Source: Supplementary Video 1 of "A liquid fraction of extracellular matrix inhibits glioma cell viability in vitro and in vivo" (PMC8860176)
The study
The authors prepare a concentrated saline-soluble fraction of extracellular matrix from decellularized pig urinary bladder (ECM-SF) and test how it affects glioma cells and non-neoplastic brain cell lines in culture, and rats in vivo.

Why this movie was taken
It is part of a caspase activity comparison between cell types. HMC3, a non-neoplastic brain cell line, was plated in a 12-well plate, left to attach overnight, then given medium with 3 mg/mL ECM-SF and 1.5 uM NucView 488. This reagent becomes fluorescent (green, nuclear) when cleaved by active caspase-3; caspase-7 can also cleave it. Single green field, no separate view of the cells; one image every 10 min for 12 h (73 frames). No clock or scale bar.

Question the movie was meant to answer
Does caspase-reporter fluorescence change in these cells during 12 h in ECM-SF, and if so when and in how many places?

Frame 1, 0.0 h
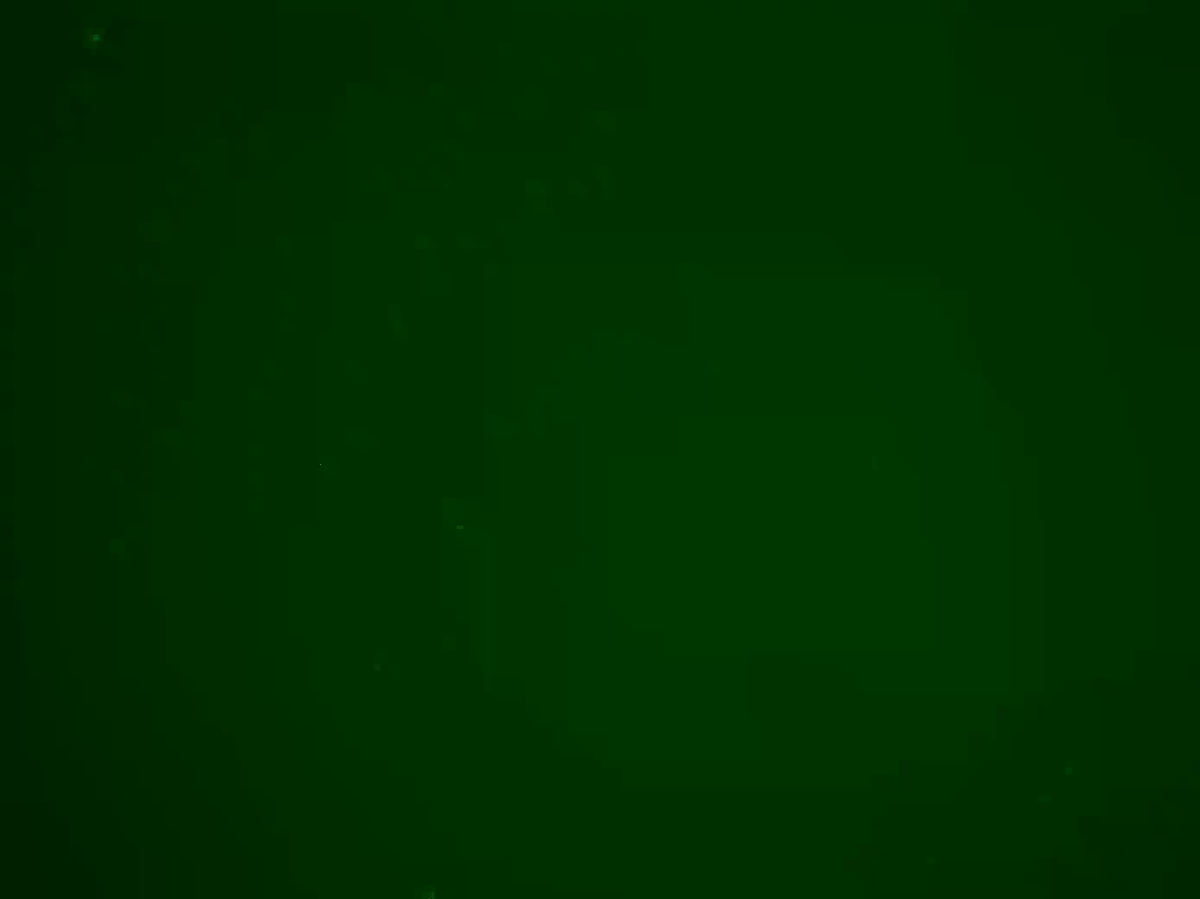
These are probably 1119 primary human glioma cells, attached to plastic overnight and now bathed in soluble bladder-matrix extract plus NucView 488. HMC3 and 0319 fit the study's other two recordings better: one stays almost dark and the other fills with lit nuclei. Living cells hold caspase-3 and caspase-7 as inactive proenzymes. Death-receptor signalling through caspase-8, or mitochondrial cytochrome c release through caspase-9, cleaves them into active executioners. NucView enters cells as a DNA dye tethered to a DEVD peptide that keeps it from binding DNA. Active caspase cuts the tether, and the freed dye binds DNA and lights up the nucleus. Each cell that commits to apoptosis should therefore appear as a compact bright nucleus and usually stay lit, so the movie asks whether, when and in how many cells the extract triggers this step.

At the start, almost no cell shows executioner caspase activity. The field holds only a diffuse haze, probably from medium, extract and uncut dye, and a handful of weak specks, which could be a few cells already dying after plating or fluorescent debris. Very faint cell-sized smudges may be autofluorescence or slight dye background in intact cells. Without a separate view of the cells, their number and health cannot be judged; darkness here means only no detectable caspase signal.

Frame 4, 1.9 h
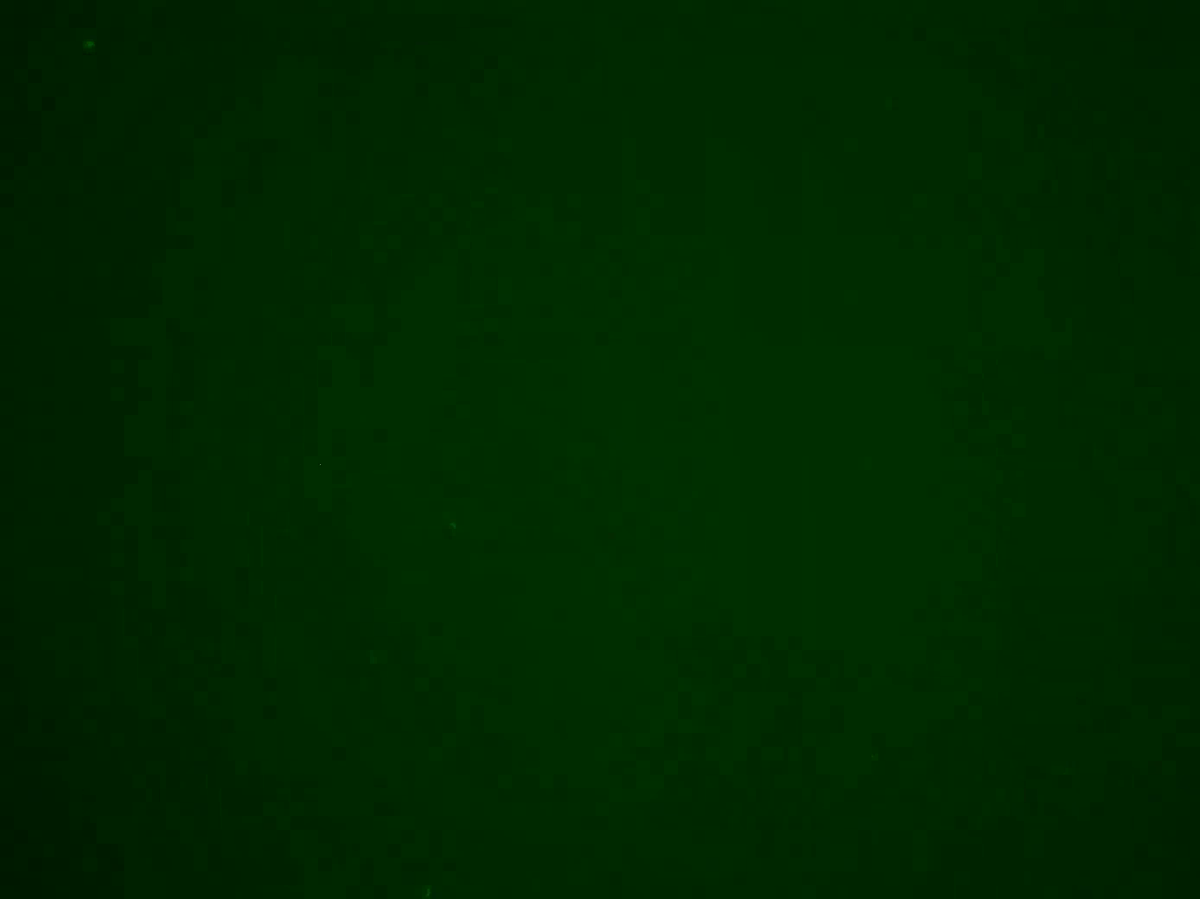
The cells have not visibly switched on executioner caspases during their first half hour in the extract. No new lasting bright nucleus appears, and the few specks present at the start have not multiplied: the main ones persist with slight shifts, while weaker ones fade. Such stable, weak points fit debris or cells already dying before treatment better than a fresh wave of apoptosis.

This silence is expected so early and says little about the extract. In other cultured cells, death signals often take hours to engage caspase-8 or permeabilise mitochondria, and single cells then activate caspase-3 abruptly. Caspase-independent death would also stay dark.

The diffuse haze dims gradually across the field. The study's recordings of other cells lose the same haze, so medium, dye or optics are likelier causes than these cells. The faint cell-sized smudges become harder to see with it, so their fading does not show cell loss.

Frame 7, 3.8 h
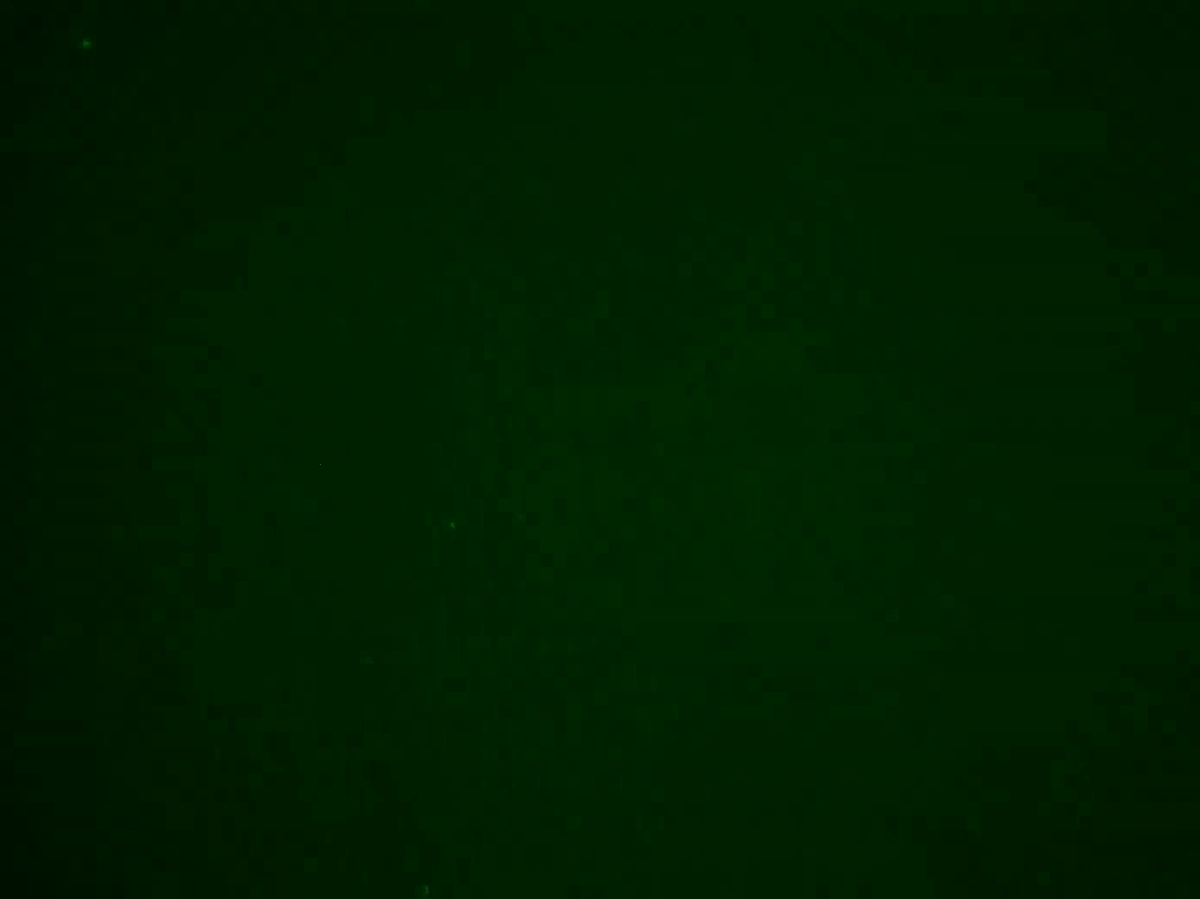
The cells still show no detectable switch to executioner caspase activity after one hour in the extract. No new compact nucleus lights up and stays lit. The same few specks remain almost in place. The central one stands out more clearly than at half an hour, but it does not spread to the size of a nucleus. Because the haze around it is falling, clearer contrast is a simpler reading than a dying cell freeing more dye.

The main specks stay visible as the haze keeps dimming, so a new nucleus at least as bright as these should still stand out. The silence is therefore unlikely to be just a lost signal, although weaker caspase activity could be missed.

Most cells present are probably keeping caspase-3 and caspase-7 as proenzymes. In other cells, XIAP can also restrain small amounts of active caspase, but this movie cannot test that. Nor can it show whether the cells are healthy, still in a delay before apoptosis, or dying without caspases.

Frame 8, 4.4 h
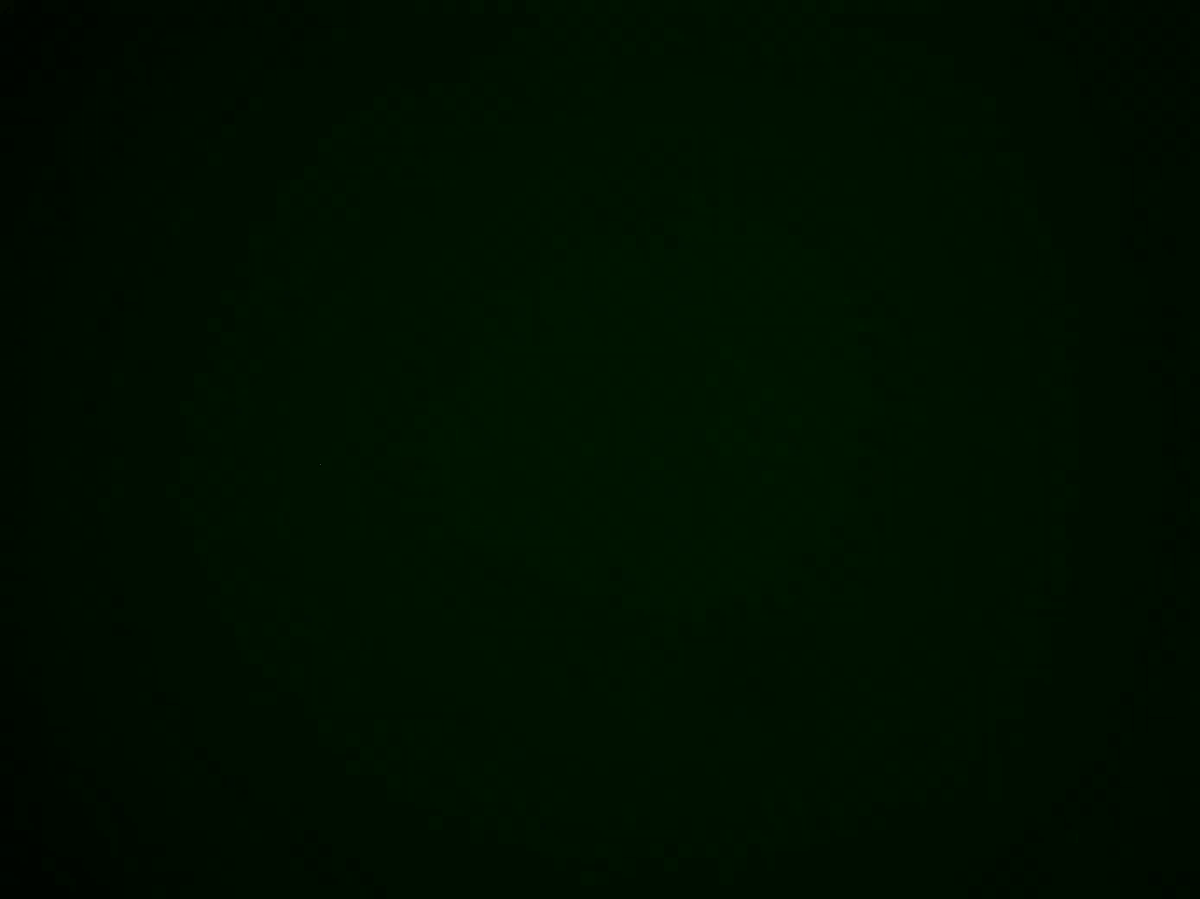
No cell shows executioner caspase activity at this point, but the test has become weaker. Ten minutes after the last view, the three main specks, far apart in the field, are all gone, while the haze between them drops by about half. Dying cells detach or lose DNA-bound dye one by one, not in step with the medium around them. The shared loss therefore points to an imaging fault, probably lost focus, perhaps with weaker illumination: halved light alone should have left the brightest speck detectable. It cannot be read as caspases switching off: cleaved NucView does not revert, and dye already bound to DNA would not report a later fall in enzyme activity.

The earlier reassurance that a new nucleus as bright as the specks would stand out no longer holds from here, because the specks themselves are now lost. The cells are probably still holding caspase-3 and caspase-7 inactive, as over the first hour, but a weak or scattered start to apoptosis could now go unseen.

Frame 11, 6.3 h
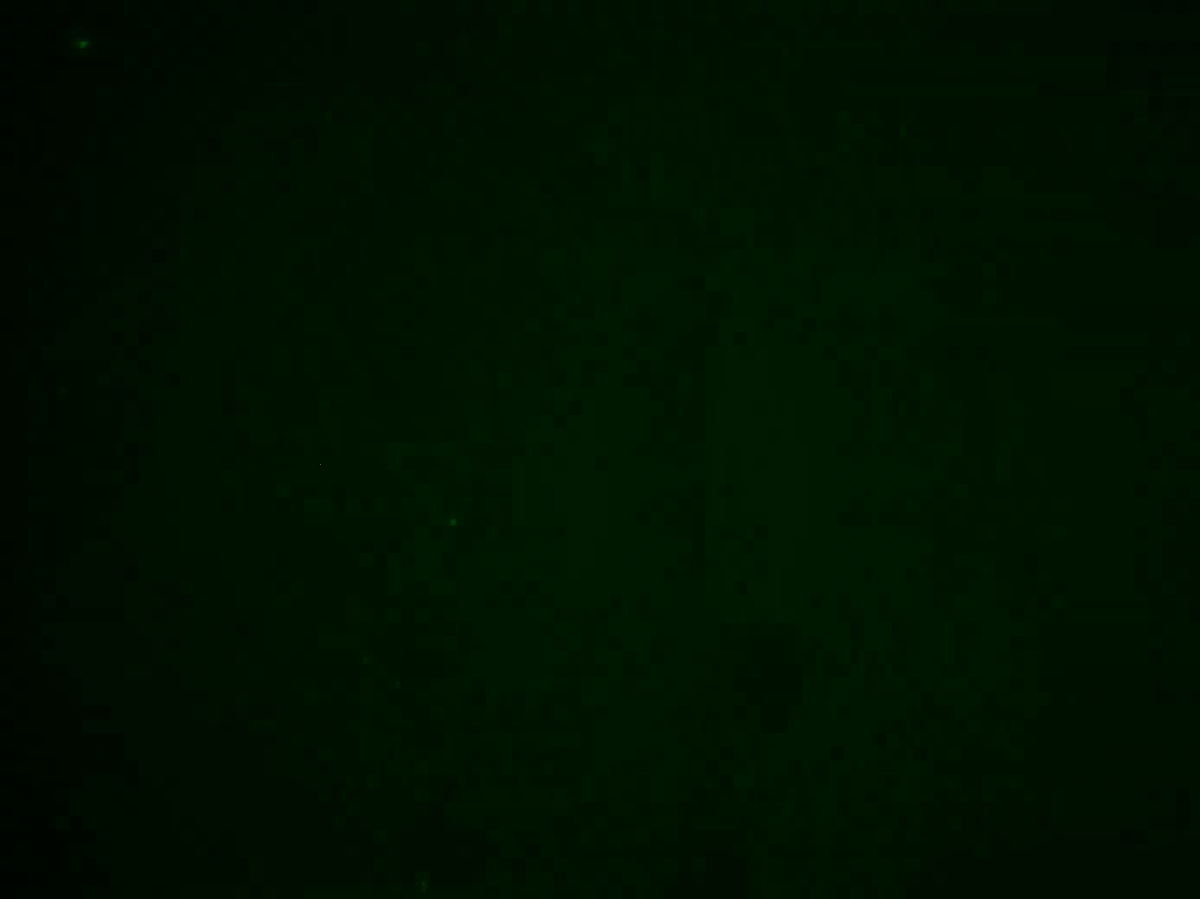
The cells still show no wave of executioner caspase activation about 1.7 h into the extract. By 1.3 h three widely separated specks are visible again, together with the haze around them. They are probably the same three that vanished just before, since three unrelated cells would hardly activate caspases in step with a brightening of the medium. Their return within ten minutes supports a temporary focus or illumination fault, so the loss of sensitivity I described was short-lived, and a nucleus as bright as these specks should now be detectable again.

Since then the specks have stayed in place without clear brightening, and the one at the field's edge has only weakened. A cell newly activating caspase-3 would be expected to free more dye onto its DNA and grow brighter, so old debris or cells that died earlier remain the better reading. Most cells present are probably still keeping caspase-3 and caspase-7 inactive, although weak activity or caspase-independent death could have been missed.

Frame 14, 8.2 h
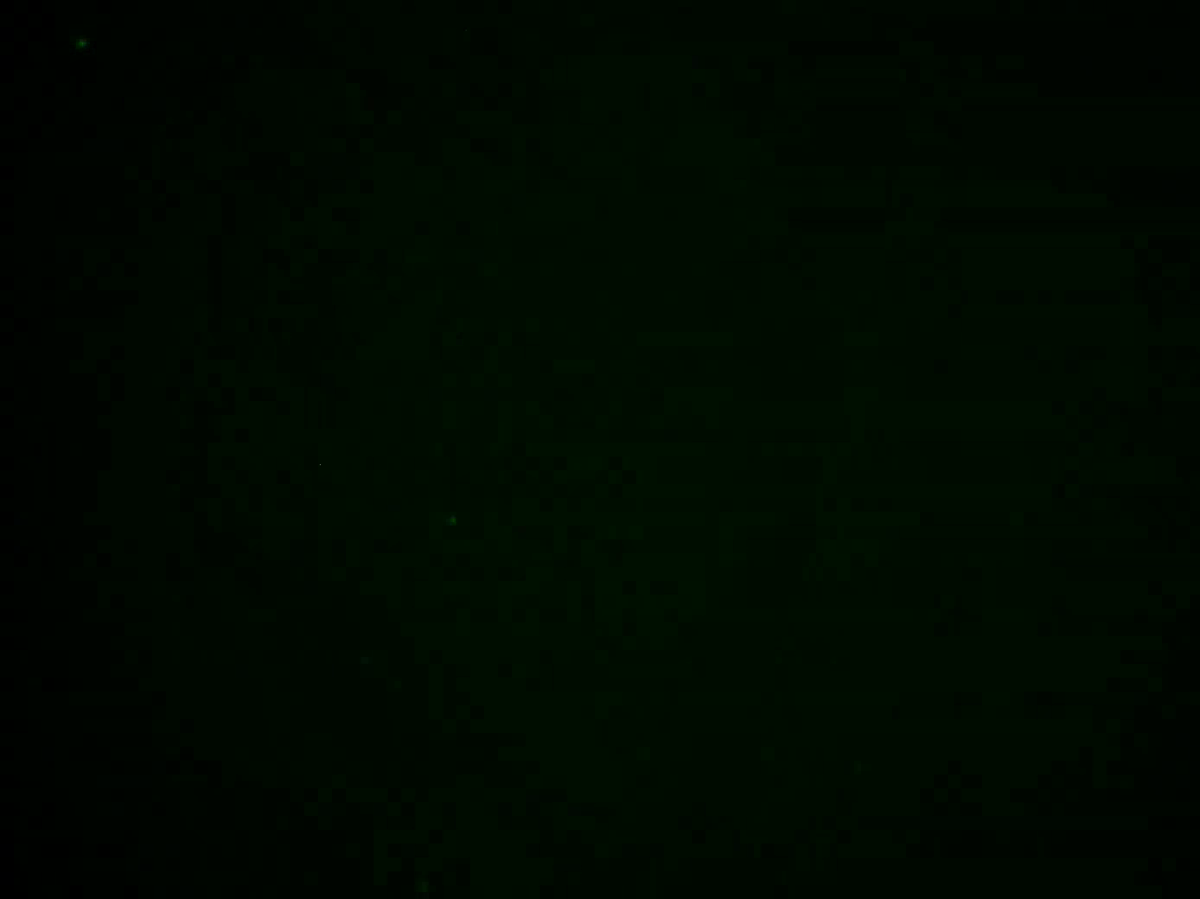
The cells still show no detectable switch to executioner caspase activity about 2.2 h into the extract, as no new compact nucleus lights up and stays lit. The two clearest specks hold their places and roughly their brightness, and the weaker ones remain near the limit of detection. This again suits debris or cells that died earlier.

Here the haze dims steadily while the main specks persist, unlike the earlier joint loss. Dye bound in the specks is therefore not bleaching away, and a nucleus as bright as these specks should still stand out. Bleaching of the medium or unbound dye may contribute to the falling haze.

The silence has a useful comparison: in the study's recording of 0319 glioma cells, some thirty nuclei are already lit at this stage. The reagent can therefore report caspase activity this early, and these cells respond more slowly or less. Two hours is too short to call them resistant, because the steps before executioner activation often take hours in other cells. Weak activation, caspase-independent death and low cell number also remain possible.

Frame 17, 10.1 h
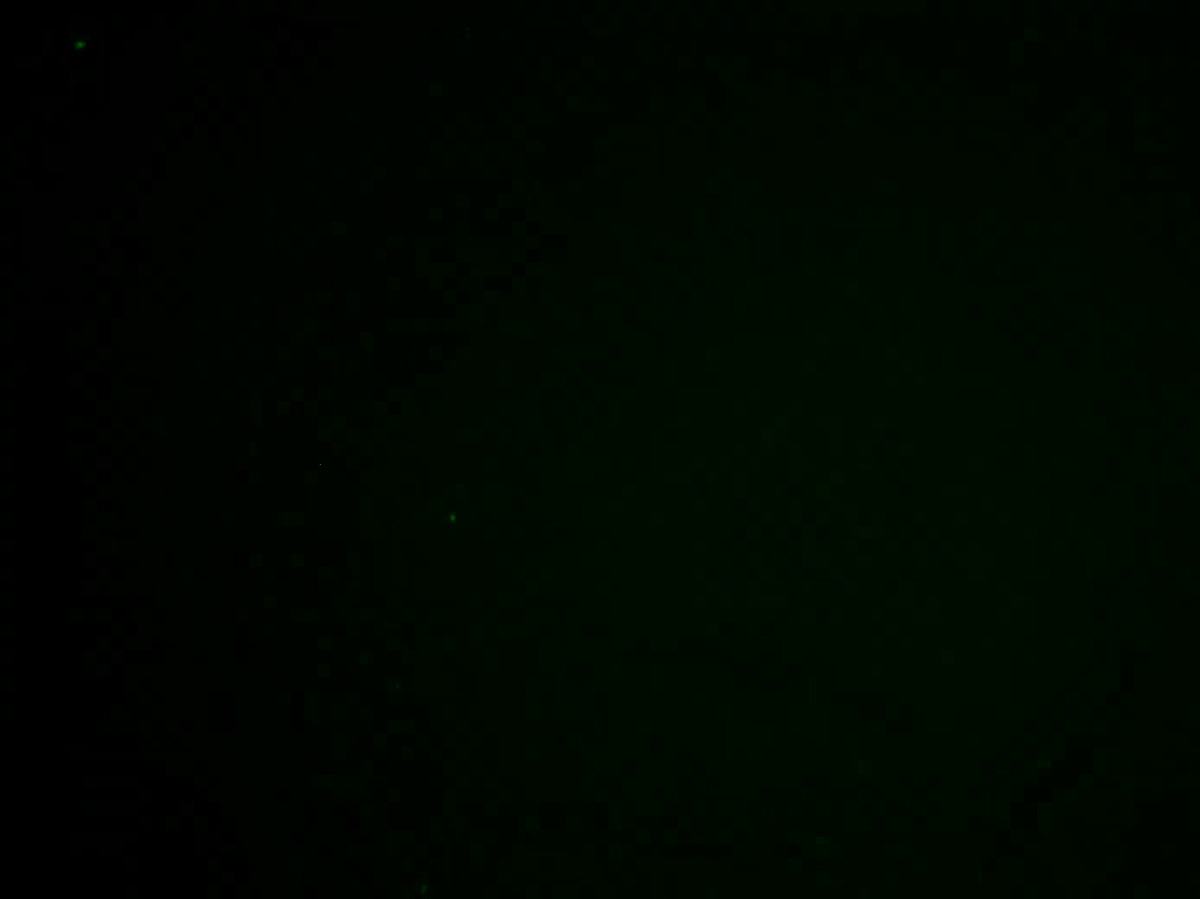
The cells still show no detectable executioner caspase activity about 2.7 h into the extract, since no new compact nucleus lights up and stays lit. The two clearest specks keep their places and stand out slightly more, as does a weaker one at the field's margin. Because unconnected points gain contrast together against a darker haze, this is too small and too shared a change to count as cells starting apoptosis.

The haze dims until about 2.5 h, then partly returns, more on one side of the field. Bleaching cannot restore signal, so uneven illumination, focus or video compression must also contribute. The return is broad and has no nuclear shape, so it does not report caspase cleavage.

The specks stay visible throughout this interval, so a comparably bright nucleus should have been seen. Most cells present are probably still holding caspase-3 and caspase-7 inactive. They may be tolerating the extract, or they may still be in the delay that precedes apoptosis; their viability remains untested.

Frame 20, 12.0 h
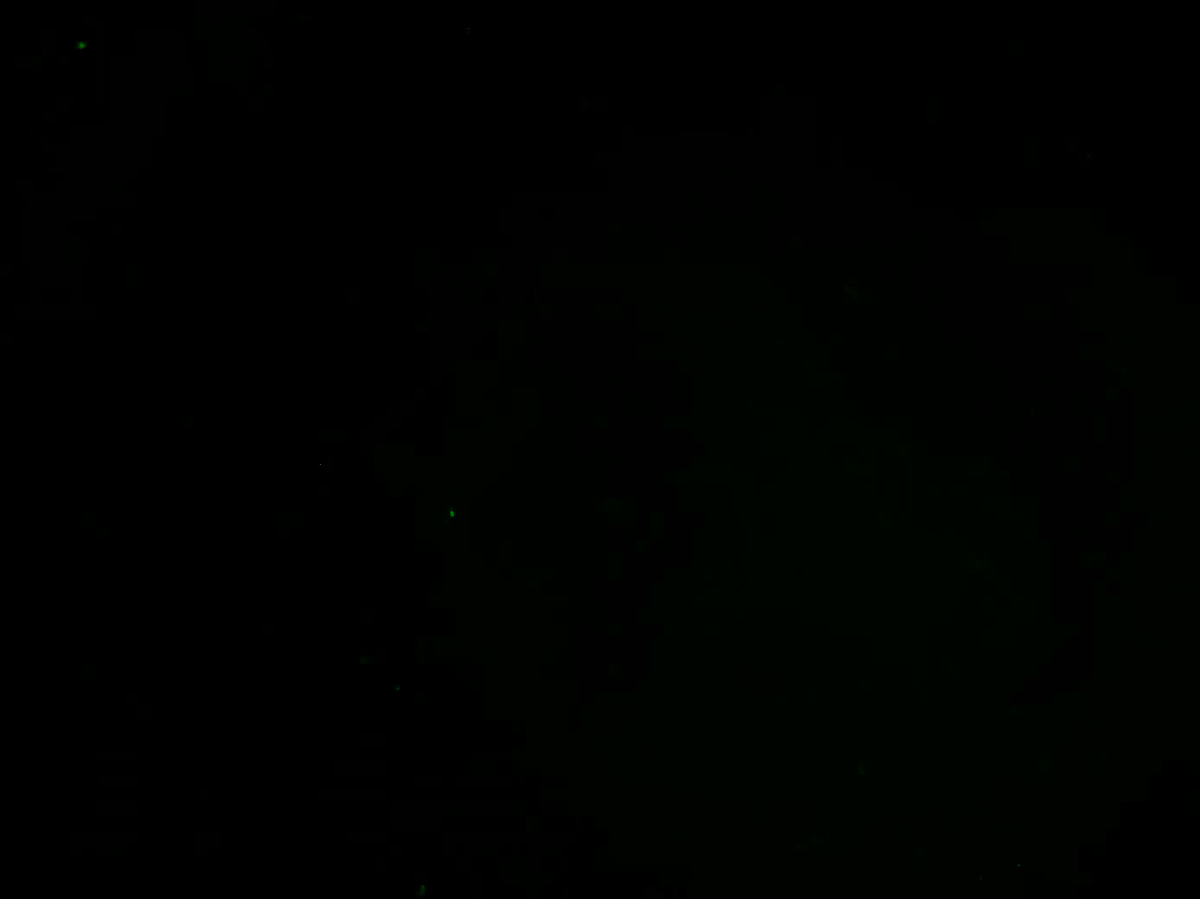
The cells reach about 3.2 h in the extract with no wave of executioner caspase activation, but one may be beginning. A very faint, short streak now appears far from the two clearest specks, in a place where nothing stood out before. It could be the first nucleus taking up freed NucView, although it is still too weak to tell from something that sharper focus has revealed.

Focus does seem better. All specks vanish for one frame at 3.0 h, as they did at 1.2 h, and return at 3.2 h smaller and crisper, the central one with about twice its former peak. Several old faint points sharpen with them, so these need not report new caspase cleavage. The haze falls by 2.8 h and stays low, which also makes weak signals easier to detect.

The central speck has shifted slightly while the corner speck has hardly moved, so whole-field drift does not explain its motion; a cell may be carrying it, or loose debris may be drifting. Most cells present probably still keep caspase-3 and caspase-7 inactive. Three hours of near silence shows a slow response at most, and cannot yet show that the cells survive the extract.

